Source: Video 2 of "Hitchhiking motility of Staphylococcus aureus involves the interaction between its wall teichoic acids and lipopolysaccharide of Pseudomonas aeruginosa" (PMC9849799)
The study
The authors mix Staphylococcus aureus, which has no flagella or pili, with the flagellated bacterium Pseudomonas aeruginosa, and test in culture, in worms and in mice whether the second affects where the first goes, and which surface molecules matter.

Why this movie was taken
It belongs to the Caenorhabditis elegans experiments. L4 worms (strain N2) were placed for 30 min on agar carrying the bacteria, then paralysed with levamisole on agarose pads, and the digestive tract was imaged by confocal microscopy. According to the caption, the bacteria are S. aureus SA113 expressing mCherry (red) and P. aeruginosa PAO1 stained with SYTO 9 (green). The worm itself also gives green autofluorescence, so green is not only bacteria. Single panel; images every 30 s for 5 min. The file has many more frames than that implies, so frames do not map simply to time points. No clock or scale bar is mentioned or visible.

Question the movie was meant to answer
Do the red and green bacteria change position in the worm's digestive tract over a few minutes, and how are their positions related?

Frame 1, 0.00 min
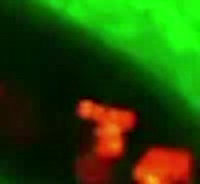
The system is the digestive tract of a young C. elegans carrying two swallowed bacteria. Normally the muscular pharynx sucks in bacteria, its grinder breaks most of them, and the debris passes into the intestine, a tube of epithelial cells around a narrow lumen that empties by periodic defecation contractions. Levamisole, a nicotinic agonist, locks the body-wall muscles in contraction (PMC5931475), so whole-body movement should be small, though residual gut movement or fluid flow could still carry bacteria. S. aureus cannot swim and grows in clusters; P. aeruginosa swims with a polar flagellum. The experiment asks whether S. aureus shifts position here, and whether it does so together with P. aeruginosa.

At the start, S. aureus sits in compact mCherry-bright clusters: a branched one with a rounded tip of one or a few cells, and a larger mass beside it. A dimmer patch below the first is probably S. aureus out of focus. The broad SYTO 9-channel band alongside is continuous and shows no separate rods, so it is more likely autofluorescent worm tissue, perhaps intestine, than packed P. aeruginosa. Second-channel signal also runs through the branched cluster, strongest in two stem spots and the rounded tip, weaker in the arm; another bright spot lies on the larger mass. The dim patch has none. P. aeruginosa may be attached, but SYTO 9 crosses membranes and stains S. aureus strongly (PMC12919939), so dye transfer, overlap in depth or bleed-through could look the same. One frame cannot show motion.

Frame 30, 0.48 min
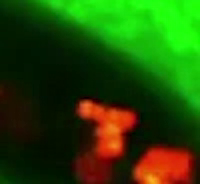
Neither the S. aureus clusters nor the worm tissue visibly moved over this interval. The branched cluster keeps its arms and rounded tip, the larger mass stays beside it, and the spots carrying both signals stay at the same places within them. If these are separate exposures, the clusters are being held: a free coccus about 1 µm across would drift several micrometres in half a minute by Brownian motion alone, so cohesion between cells, contact with the gut lining or viscous lumen contents probably restrains them. The stillness also fits effective paralysis, with no gut contraction or flow passing here.

That conclusion is weak, because the file holds more frames than the 30 s sampling should give, and these may repeat a single exposure. Any P. aeruginosa in the double-signal spots is not visibly towing S. aureus yet, and the stillness cannot separate attached cells from stain transfer or bleed-through.

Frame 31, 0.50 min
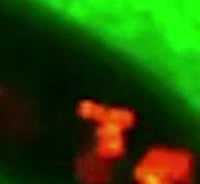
The S. aureus cluster stays anchored, but the end of one arm has shifted slightly. The arm pointing toward the larger mass ends a little shorter and blunter, by roughly a tenth of the rounded tip's width, while that tip, the stem and the larger mass hold their places. A shift confined to one end argues against whole-worm movement, gut contraction or stage drift, which would carry everything together. Loosely held cells there probably rocked or tilted partly out of focus, as Brownian motion or small fluid movements could make them do. The change is small enough that image noise or compression could also explain it.

If this is the first new 30 s exposure, the earlier stillness was probably one repeated image and says little about restraint. The strongest double-signal spots stay in the stem; the arm itself carries weaker second-channel signal that is slightly stronger than before. That could come from attached P. aeruginosa or from stained S. aureus turning in focus, so nothing here shows P. aeruginosa pulling S. aureus.

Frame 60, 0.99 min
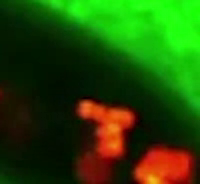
Neither bacterium visibly changed position over this interval. The branched S. aureus cluster keeps both arms and its stem, the arm toward the larger mass stays short and blunt, and the spots carrying both signals remain two in the stem and one at the edge of the larger mass. The worm tissue alongside is also still, so there is no sign of gut contraction or flow.

This stillness says little about what holds S. aureus. The only possible shift came as a step near 0.50 min, followed by about half a minute of no movement, which fits one exposure shown repeatedly at the stated 30 s sampling better than cells that moved and then stopped. The blunted arm's persistence therefore does not confirm that its cells moved. Whether the double-signal spots are attached P. aeruginosa, and whether they would carry S. aureus, can be judged only by comparing separate exposures.

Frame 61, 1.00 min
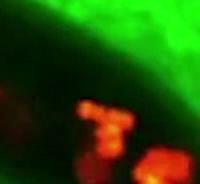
The S. aureus clusters stay held in place while their outlines change slightly. The arm toward the larger mass now slopes down at its outer shoulder where its upper edge was flatter, and the foot of the stem looks rounder. The larger mass has also lost some of its square corner. Loosely held cells probably rocked or tilted in depth, though the change is close to the resolution limit and small edge changes in both clusters could come from focus or compression.

This second step, about 30 s after the first, supports a new exposure every half minute. If so, the clusters have kept their places across three exposures, which is better evidence for restraint by cohesion, gut contact or viscous contents than the stillness between steps. The double-signal spots also keep their places within S. aureus, so any P. aeruginosa there stays associated without visibly carrying it. Bleed-through or stain transfer would give the same fixed relationship. The neighbouring worm tissue shows no contraction.

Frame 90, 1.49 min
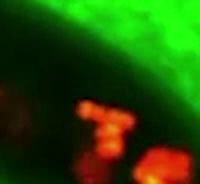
Neither bacterium visibly changed place. The S. aureus clusters remain held beside still worm tissue, with no sign of contraction, flow or swimming that carries cells along. The arm nearest the larger mass keeps the lower slope it took at 1.00 min, so that small tilt of the arm was probably a real shift of loosely held cells and supports a new exposure at that step. Within the branched cluster, the lower double-signal spot broadens toward the middle of the stem, a slight waist appears between the two spots, and the foot of the stem looks squarer again. These changes build up over roughly the first 15 s and then hold. Cells rocking in place could do this, but the worm tissue gains fine texture too, so the picture settling after a newly encoded frame is more likely.

A repeated exposure adds no new evidence about what restrains S. aureus. The two signals stay together, but this still cannot separate attached P. aeruginosa from stain transfer or bleed-through.

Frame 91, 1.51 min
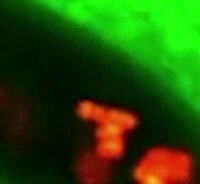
The S. aureus cluster stays anchored while the end of its arm nearest the larger mass reaches slightly farther outward, by a little under a tenth of the rounded tip's width. This reverses the shortening at 0.50 min. Back-and-forth movement at one end, with the stem and opposite tip fixed, fits a few loosely held cells rocking or tilting in depth about an attachment, driven by Brownian motion or small fluid movements, better than directed transport. The shift remains near the resolution limit.

This is the third step at a multiple of 30 s, which makes separate exposures more likely, though regular re-encoding could share that timing. The two stem spots hold their places, and second-channel signal now also reaches the arm's moving end, more weakly than in the stem. Any P. aeruginosa or dye there would be moving with S. aureus, but a change in which stained cells lie in focus would look the same. The still worm tissue argues against gut contraction.

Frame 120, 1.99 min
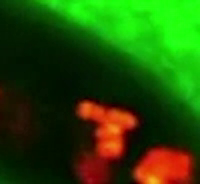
The S. aureus clusters stay held where they were, beside still worm tissue, with no sign of gut contraction, flow or cells being carried along. The arm nearest the larger mass keeps the outward reach it gained at 1.51 min. The branched cluster looks more clearly lobed, with a faint notch between its arms, as expected if it is several rounded cells or small groups stuck together. The dim S. aureus patch below the stem becomes smoother and about 15% brighter, while the sharp stem does not, so its cells may be coming closer to the focal plane.

These details build up over roughly the first 15 s and then hold, which fits one exposure settling as it is re-encoded. The brightening therefore probably belongs to the difference between this exposure and the last. Second-channel signal at the arm's end is about a quarter stronger than at 1.49 min with little change in mCherry, which suggests stained material there coming into view, whether P. aeruginosa or dyed S. aureus. It does not show what restrains the cells.

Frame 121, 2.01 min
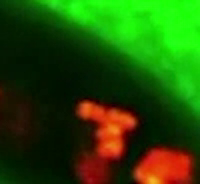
The S. aureus clusters stay held in place, with at most a slight change in one arm. The arm nearest the larger mass reaches just as far, but its upper shoulder slopes more steeply. A loosely held cell there may have tilted or moved slightly in depth, but the worm tissue loses fine texture and the larger mass's outline softens at the same moment, so re-encoding could explain all of it.

The shoulder looked similar at the 1.00 min step, so it shows no progressive movement in one direction. If each half-minute step is a new exposure, the clusters have now kept their positions through five, favouring restraint by cohesion, gut contact or viscous contents over free drift. The two strongest double-signal spots stay in the stem and the weaker signal at the arm's end also persists, so any P. aeruginosa is staying with S. aureus without visibly carrying the cluster. Bleed-through or stain transfer remains possible.

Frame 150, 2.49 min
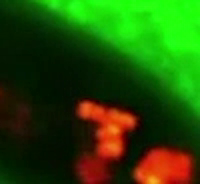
Neither bacterium visibly changed place: the S. aureus clusters remain held beside still worm tissue, with no gut contraction, passing flow or swimming that carries cells along. The branched cluster keeps its rounded tip and both arms, and the arm nearest the larger mass keeps its reach and sloping shoulder. The dim S. aureus patch below the stem stays in place but brightens by about 7%, after a larger rise before 1.99 min, while the stem's mCherry stays level. Its cells are probably moving slowly toward the focal plane, or the plane toward them.

The waist between the two double-signal spots in the stem clears by about 2.24 min, then everything holds. This is probably one repeated exposure being refined, so the movement in depth would have happened between exposures and nothing here adds evidence for restraint. The double-signal spots stay fixed within S. aureus, which fits attached P. aeruginosa, stain transfer or bleed-through equally well, and no separate moving P. aeruginosa is visible.

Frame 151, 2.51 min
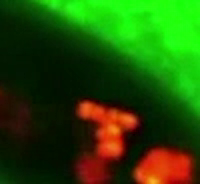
The S. aureus clusters stay anchored, while the end of the arm nearest the larger mass again shifts in place. It reaches slightly farther out, by roughly a tenth of the rounded tip's width, and becomes narrower, with a clearer notch where it joins the rest of the cluster. The opposite tip, stem and larger mass hold still, so stage drift or gut contraction is unlikely. One or a few cells at that end probably pivoted or tilted in depth about their attachment, though the change is near the resolution limit and the larger mass also smooths slightly, as re-encoding would do.

This arm shortened at 0.50 min and lengthened at 1.51 min, so the sequence still suits weak, passive rocking better than transport. If each step is a new exposure, the clusters have now kept their places through six. Second-channel signal at the arm's end now stands out as its own spot, nearly as strong as the lower stem spot, so the moving end is double-signal too. It could be attached P. aeruginosa or a stained S. aureus cell turned into focus, and the frames do not show which, or that it drives the rocking.

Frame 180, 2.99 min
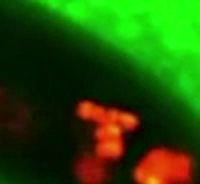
Neither bacterium visibly changed place: the S. aureus clusters stay held beside still worm tissue, with no gut contraction, passing flow or cells carried along. The arm nearest the larger mass keeps the reach and notch it had at 2.51 min, and its narrow end stays distinct, as expected of one or a few cocci on a slender junction. The foot of the stem squares off and the dim S. aureus patch below it becomes slightly more compact.

These changes are complete by about 2.74 min and then hold, while the worm tissue alters slightly in texture too. As in earlier half-minutes, this fits one exposure being refined better than cells rearranging, so it adds no new evidence about restraint. Double-signal spots remain fixed in the stem and at the arm's end, where the second-channel signal survives refinement and is about twice its strength at the start for nearly the same mCherry. Mixed-species contact or dye uptake there could explain it. No separate P. aeruginosa is seen swimming or towing S. aureus; within a repeated exposure, neither could show up.

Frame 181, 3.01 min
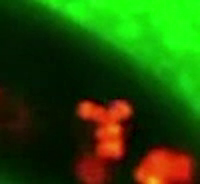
One arm of the S. aureus cluster has swung about its base while the rest stays anchored, the first clear movement of cells in this movie. The arm that pointed toward the larger mass now angles away from it, making the cluster Y-shaped. Its rounded end has moved by roughly three-quarters of the opposite tip's width, too far for re-encoding. The opposite tip, stem, larger mass and worm tissue hold their places, ruling out stage drift or a gut contraction that moved everything. One or a few cocci probably pivoted on a flexible attachment, though one cell leaving focus as another entered could look similar.

This step strongly supports a new exposure each half-minute, and makes the earlier small arm shifts more credible as rocking. The swing could have taken any time up to about 30 s. Second-channel signal has left the arm's old end and lies in its new one, somewhat weaker, so the double-signal material probably swung with the S. aureus. This is what attached P. aeruginosa would do, but dye inside the S. aureus cells would travel the same way. Brownian motion or local fluid movement could drive the swing, and a push from an attached swimmer is possible but not seen.

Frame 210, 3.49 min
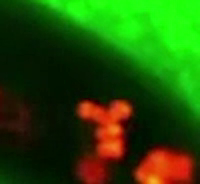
Neither bacterium visibly changed place. The S. aureus cluster keeps its Y shape, with the swung arm at the angle it reached by 3.01 min, and the larger mass and worm tissue keep their places, with no sign of gut contraction or flow. The swing's survival through later refinement of the picture confirms that it was not an encoding artefact. It does not show that the arm came to rest there, because this is probably one exposure repeated.

The waist in the stem deepens, separating its two double-signal spots, and the arms look more distinctly lobed, as expected of rounded cocci or small groups stuck together. These details settle by about 3.24 min and then hold, so they are unlikely to be cell movement. Second-channel signal at the swung arm's outer end sharpens into a spot not much weaker than those in the stem, so the material that swung is double-signal. A second such area, on the upper part of the larger mass, also becomes clearer. Both could be P. aeruginosa held against S. aureus or dyed S. aureus, and neither is a separate swimming cell.

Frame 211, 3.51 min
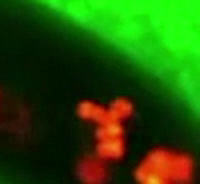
The swung arm of the S. aureus cluster has shifted a little further the same way, while the rest stays anchored. Its end reaches farther from the larger mass, by roughly a seventh of the opposite tip's width, and the arm looks longer. The opposite tip, stem and larger mass hold still, so the movement is local to the arm. Probably the same one or few cocci pivoted further on their flexible attachment, or tilted so that more of the arm lies in focus.

This second step is much smaller than the swing at 3.01 min. Two steps in one direction could suggest a steady push, but a tethered cell moving randomly would often do the same, and this arm has reversed before. At the same step the second-channel signal at its end falls by about a third while its mCherry barely changes and the stem spots hold. The cells may have rolled so that the stained part left focus, or an attached P. aeruginosa may have turned away or detached. No separate P. aeruginosa appears beside the arm, so a departure is not shown.

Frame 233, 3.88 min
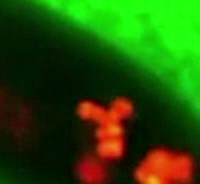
Neither bacterium visibly changed place. The S. aureus cluster keeps its Y shape, with the swung arm at the angle and reach it gained by 3.51 min, and the larger mass and worm tissue hold still, with no gut contraction or passing flow. The small extra pivot at 3.51 min has survived refinement of the picture, and so has the weaker second-channel signal at the arm's end. Both are more likely real changes in one or a few tethered cocci than encoding effects.

The waist between the two double-signal spots clears slightly. The dim S. aureus patch below the stem becomes more compact and about 12% brighter, with a sharper edge, while the stem's mCherry stays level, so its cells are probably nearer the focal plane than in the previous exposure. These details settle by about 3.76 min, as in earlier half-minutes, so this is probably one repeated exposure. It therefore cannot show whether the arm or the patch is still moving. The double-signal spots stay in the stem, and no separate P. aeruginosa appears beside the swung arm.

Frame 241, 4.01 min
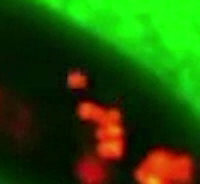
One or a few S. aureus cells have probably broken off the branched cluster. The swung arm has lost its rounded end, leaving a short stub, and a separate mCherry-bright body of about that size and total brightness now lies beyond the opposite tip, nearly three tip-widths from where the arm ended. The earlier swings suggest this attachment was already loose. A different coccus could instead have arrived while the arm's end left focus, since the crossing itself was not captured.

The rest of the cluster, the larger mass and the worm tissue hold still, so neither gut contraction nor stage drift moved everything. If the tip is about one coccus wide, the move is a few micrometres, which a freed cell could cover by Brownian motion within 30 s; weak local flow or an attached swimmer are also possible. The displaced body carries second-channel signal throughout, close in strength to the anchored tip, but no sharp spot or separate rod. That suits a stained S. aureus cell, and a P. aeruginosa above or below it could look similar. Co-movement of the two signals is therefore seen, while transport by P. aeruginosa is not shown.

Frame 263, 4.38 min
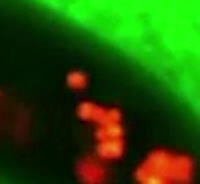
Neither bacterium visibly changed place. The separate S. aureus body stays just beyond the rounded tip, the branched cluster keeps the short stub where the swung arm had been, and the larger mass and worm tissue hold still. The gap and the displaced body both survive refinement of the picture, so the apparent detachment at 4.01 min was not an encoding artefact, although the arrival of a different cell remains possible.

The body becomes smoothly round by about 4.20 min and then holds, while a faint trace beyond the stub fades. Both are probably the picture settling, not cells moving. The round outline suits one coccus or a tight pair. Its stillness does not show that it has stuck again, because a free coccus should keep drifting and this is probably one repeated exposure. The body keeps its even second-channel signal, about as strong as the anchored tip's, and this survives refinement too. With no sharp spot or rod on it, stained S. aureus is as good a reading as attached P. aeruginosa, and carrying by P. aeruginosa is still not seen.

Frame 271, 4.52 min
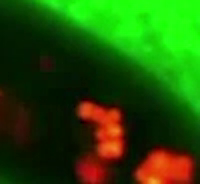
The separate S. aureus body has left its place beyond the rounded tip, so it had not settled there and was probably drifting free. A faint mCherry spot now lies nearly two tip-widths farther from the cluster. It is probably the same coccus or tight pair moving out of the focal plane, although a different dim cell could be there while the first left focus entirely. The branched cluster, its stub, the larger mass and the worm tissue hold still, so contraction or stage drift did not carry everything along.

If it is the same body, it has moved away from the arm's former end twice in almost exactly the same direction. Brownian motion easily covers each distance in 30 s, but two random steps would seldom line up this closely, so weak flow or a push deserves more weight, though two steps cannot settle it. The faint spot shows no distinct SYTO 9 signal, which its dimness would hide anyway, and the double-signal spots remain in the stem, so P. aeruginosa is not seen carrying it.

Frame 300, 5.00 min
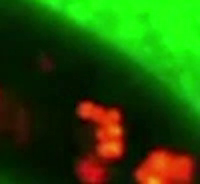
Neither bacterium visibly changed place. The branched S. aureus cluster, its stub, the larger mass and the worm tissue hold still, and the faint mCherry spot stays where it appeared at 4.52 min. That spot changes from a square block to a dim, slightly slanted smudge by about 4.75 min and then holds. It is therefore probably a real out-of-focus coccus or pair and not an encoding artefact, but its identity with the body lost from beyond the rounded tip remains unproven. Its stillness is not evidence of reattachment, because this again looks like one repeated exposure. The dim S. aureus patch below the stem gains a little more brightness, continuing its rise at steady stem mCherry.

Across the half-minute steps so far, most S. aureus stayed anchored while one arm rocked, swung and probably shed cells, a pattern that loose attachment plus Brownian motion or weak flow can explain. Double signal was not confined to the anchored stem: it built up at the arm's end before the swing, moved with it, weakened by 3.51 min, and was present throughout the displaced body. Any P. aeruginosa there moved with S. aureus, but stained S. aureus would do the same, and no separate P. aeruginosa was seen.

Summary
The pharynx of *C. elegans* draws bacteria into the gut, where clumping, adhesion, fluid movement and muscle contraction can affect where cells sit. Levamisole was used to stop the worm moving, and the autofluorescent worm tissue kept its place, though it brightened by about 15%. Most mCherry-labelled *S. aureus* remained in a branched cluster and a larger mass, probably held by cohesion, gut contact or viscous contents. One arm rocked slightly between 0.50 and 2.51 min while second-channel signal at its end roughly doubled. It swung by 3.01 min, carrying that signal, and shifted further by 3.51 min, when the signal fell by about a third. By 4.01 min its end was gone and a separate body of similar size and mCherry brightness lay beyond the opposite tip, probably one or a few released cocci. By 4.52 min that body had gone, and a faint spot lay farther away in the same direction. Loose attachment with Brownian motion or weak flow can explain this. Picture steps fall every half-minute and probably mark ten exposures, so movement between them is unseen.

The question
The movie answers this partly. Some *S. aureus* changed position: the arm swung by 3.01 min, its end was lost by 4.01 min with a body appearing elsewhere, and only a fainter, more distant spot remained at 4.52 min. Most *S. aureus* stayed put, as 0.00 and 5.00 min show. Two double-signal spots stayed in the anchored stem, but the swinging arm and the displaced body also carried second-channel signal, so the two signals did move together, as the authors' caption says. Whether that signal is *P. aeruginosa* is less clear. No separate *P. aeruginosa* can be identified here, whereas in the companion movie S1 distinct SYTO 9-bright bodies sit beside mCherry-bright ones and change place between exposures. Simple bleed-through of mCherry is unlikely to explain all of it, because the patch below the stem became nearly as mCherry-bright as the cluster with almost no second-channel signal. SYTO 9 taken up by *S. aureus* remains a good alternative, since it stains this species strongly (PMC12919939). Attachment is plausible: in other work secreted *S. aureus* protein A bound *P. aeruginosa* Psl and type IV pili, but not flagellin (PMC4895107). Transport by *P. aeruginosa* is neither shown nor excluded.

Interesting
First, the arm swung before its end disappeared. *S. aureus* may shed cells as a flexible junction weakens. The body and the later faint spot lie almost on one line from the arm's former end, which suggests weak flow or a push but rests on two steps. I am fairly sure of the swing and moderately sure of shedding. Imaging volumes several times per second, with adhesin or matrix mutants, would test it.

Second, the patch below the stem brightened by about 70%, narrowed and sharpened between 0.00 and 5.00 min, while the neighbouring stem stayed level and sharp. Its cells may have risen into focus, by settling, compaction or slow focus drift. Focus drift could also brighten the worm tissue; so could light-induced changes, since blue light makes gut granules flash in L4 worms (PMC12610399), although the rise here is slow and broad. I am sure of the brightening but not its cause. Z-stacks with fixed fluorescent beads would separate these.

Third, second-channel signal changed where mCherry barely did: it rose at the arm's end before the swing and dropped at 3.51 min, and a double-signal area on the upper part of the larger mass became clearer from about 3.0 min as that mass became more lobed. *P. aeruginosa* may have come and gone on the surface of *S. aureus*, or stained cells may have turned in depth. My confidence in the changes is good, in their cause low. Uncompressed channels, single-stain controls and genetically labelled *P. aeruginosa*, with a flagellar mutant, would test it.

